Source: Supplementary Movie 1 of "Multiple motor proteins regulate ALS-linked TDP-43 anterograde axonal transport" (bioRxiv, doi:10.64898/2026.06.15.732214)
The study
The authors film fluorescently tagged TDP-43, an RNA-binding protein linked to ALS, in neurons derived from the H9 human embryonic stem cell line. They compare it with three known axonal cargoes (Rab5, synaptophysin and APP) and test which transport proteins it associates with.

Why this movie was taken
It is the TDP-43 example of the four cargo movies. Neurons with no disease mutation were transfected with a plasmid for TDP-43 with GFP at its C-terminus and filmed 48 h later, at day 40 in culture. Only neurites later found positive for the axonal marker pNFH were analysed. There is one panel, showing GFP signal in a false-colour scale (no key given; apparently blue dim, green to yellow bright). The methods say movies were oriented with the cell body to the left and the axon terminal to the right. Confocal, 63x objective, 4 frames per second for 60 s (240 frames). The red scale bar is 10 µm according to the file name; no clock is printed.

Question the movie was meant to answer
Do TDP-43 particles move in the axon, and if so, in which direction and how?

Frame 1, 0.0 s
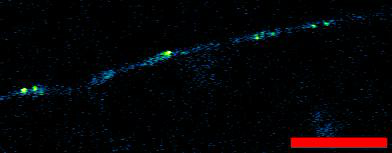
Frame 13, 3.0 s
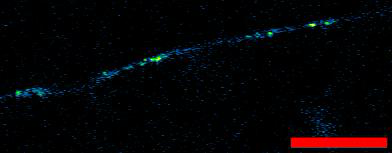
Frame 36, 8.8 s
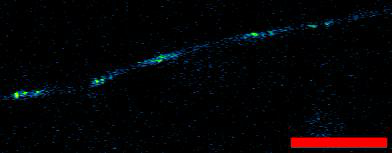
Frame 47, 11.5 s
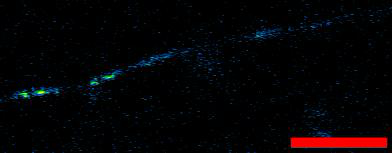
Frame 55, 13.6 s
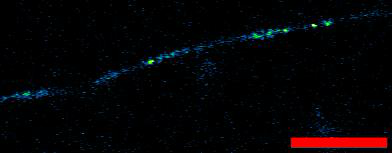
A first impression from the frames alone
A diffuse GFP-positive body crosses the axon from one flank to the other during the minute. Seen: a hazy patch about 3 µm wide lies on one side of the axon from 0 to about 20 s. It closes on the axon by 25 to 31 s, overlies it at 34 to 36 s, and lies on the opposite flank from 39.4 s to the end, strongest at 40.9 and 54.0 s. It shifts roughly 3 to 4 µm across the axon, and also drifts along it by up to about 3 µm, outward then back. The notes call it only 'the haze'. The fixed TDP-43 sites and a second haze near the scale bar hardly shift sideways, so stage drift does not explain it. Inference: it could be an out-of-focus mobile structure such as a growth cone, filopodium, glial process or debris passing over or under the axon. It could also be a steeply tilted neurite whose blurred cross-section moves as focus changes. If it is a process of a transfected cell, this would be an encounter between two neurites at the same stretch where granule runs are lost.

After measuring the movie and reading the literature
Blurred glowing body drifts across a nerve fibre
In one movie, a faint out-of-focus body in the green channel, about 3 µm wide as blurred, drifts about 3 µm from one side of a nerve fibre to the other within a minute; focus changes make it brighter or dimmer but do not explain the change of side, and what it is cannot be told.

What cannot be tested comes first. The movie has one colour, one plane and one crossing. It cannot say what the body is, whether it touches the axon, or whether its light is TDP-43-GFP rather than autofluorescence.

What is seen. A blurred patch lies below the axon in 24 of 24 one-second windows before 24 s and above it in 22 of 22 after 38 s. Flank intensities, which need no fitting, show the same reversal, while control stretches stay flat. The fitted centre travels about 3.4 µm across the axon, and 2.4 µm along it and back. Landmarks move at most about 3 px. Injected test patches were recovered on the correct side, though the fit also returned weak false patches beside bare axon, so the faintest windows count for little.

Is it focus? The axon slips out of focus near 12 s and 40.5 s. A fixed side spur and the patch brighten together each time, which puts the patch out of the axon's plane. With spur brightness as the focus index, the patch is on opposite sides in 5 of 5 matched bins; epoch accounts for 23.5 px and ten spur units for 1.2 px. It does not rebound when focus returns. The first reader's refuting condition is therefore not met.

What goes against this. Distance does correlate with spur brightness (rho -0.61). The second slip is deeper, and 10 of 22 late windows have no early focus match. One moving body beats two fixed ones in 28 of 30 held-out windows, but beats three fixed ones in only 22 of 30, with 4% less error. A chain of fixed objects lighting in turn is unlikely, not excluded.

What is inferred. A loosely held or floating structure wanders past the axon: a neurite piece, a protrusion, a glial process or debris. Its displacement is slightly faster than diffusive, which fixes no mechanism. The axon is not visibly displaced, and too few granules run there to test transport. None of 3 other movies shows a crossing.

The paper does not mention it in the passages read or in Figs 1, 2, 3 and 5. Fig. 1B shows off-axon GFP dots, and the cultures are open channels, so stray labelled structures are expected. Mobile lateral protrusions and crossings of axons are known (PMC5478281).

Verdict: a real but ordinary movement, n = 1, identity unknown. Its use is a caution: focus slips in this movie dim the axon and its granules, and could break tracks (inference).

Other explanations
1. Stationary tilted object or focus blur (about 0.06). For: the rho of -0.61. Against: opposite sides in 5 of 5 matched focus bins, no rebound. A focus change invisible to the spur is not excluded.
2. Several fixed objects fading in and out (about 0.06). Two: held-out loss in 28 of 30 windows. Three: loses 22 of 30, total error only 4% worse, so not excluded by fit alone; it would need three objects to light up in order along a smooth path.
3. Stage drift (<0.02). Landmarks move at most about 3 px.
4. Swaying protrusion of this same axon (a sub-case of real motion, about 0.3 of it). For: a side spur on the same axon brightens at the same defocus. Against: no stalk resolved; signal in the gap is what blur would give (inference).
5. An encounter that affects the axon or its cargo. Axon centreline stays within about 0.5 px at 24-40 s and local signal rises as summation would give. Only one clear granule run in the stretch, at 4-7 s: effect on transport untestable.

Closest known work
Nearest opened: PMC5478281 (eLife 2017, passages opened). Axons in culture cross and zipper; thin lateral protrusions from shafts are 'highly dynamic' and touch other axons. Same: mobile structures beside and across axon shafts in culture. Differs: mouse olfactory explants, longer recordings, identified structures, no TDP-43. Left as new: only one instance of an unidentified body beside a TDP-43-GFP axon.
PMC7301158 (opened, one debris-related passage returned; title): TDP-43 transfer between neuron-like cells. The movie shows no transfer.
PMC9133736 (opened, no match for focus, crossing, debris or neighbouring): TDP-43 granule transport in axons.
PMC3049770, PMC4559444 (not opened, search abstracts only): filopodia are dynamic and can contact axons.

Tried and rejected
Focus as the cause of the side change: rejected by matched focus bins and by the two slips. Two fixed objects (28 of 30 held-out windows against); three fixed objects disfavoured, not excluded (22 of 30). Stage drift. A tethering stalk: not resolvable. A bend or tug of the axon: none above about 0.5 px. A six-part focus index match was weak, because most early windows had no close late match; best pair 13 s and 37 s gives +22.8 vs -0.8 px. A similar crossing in the three other movies: none.

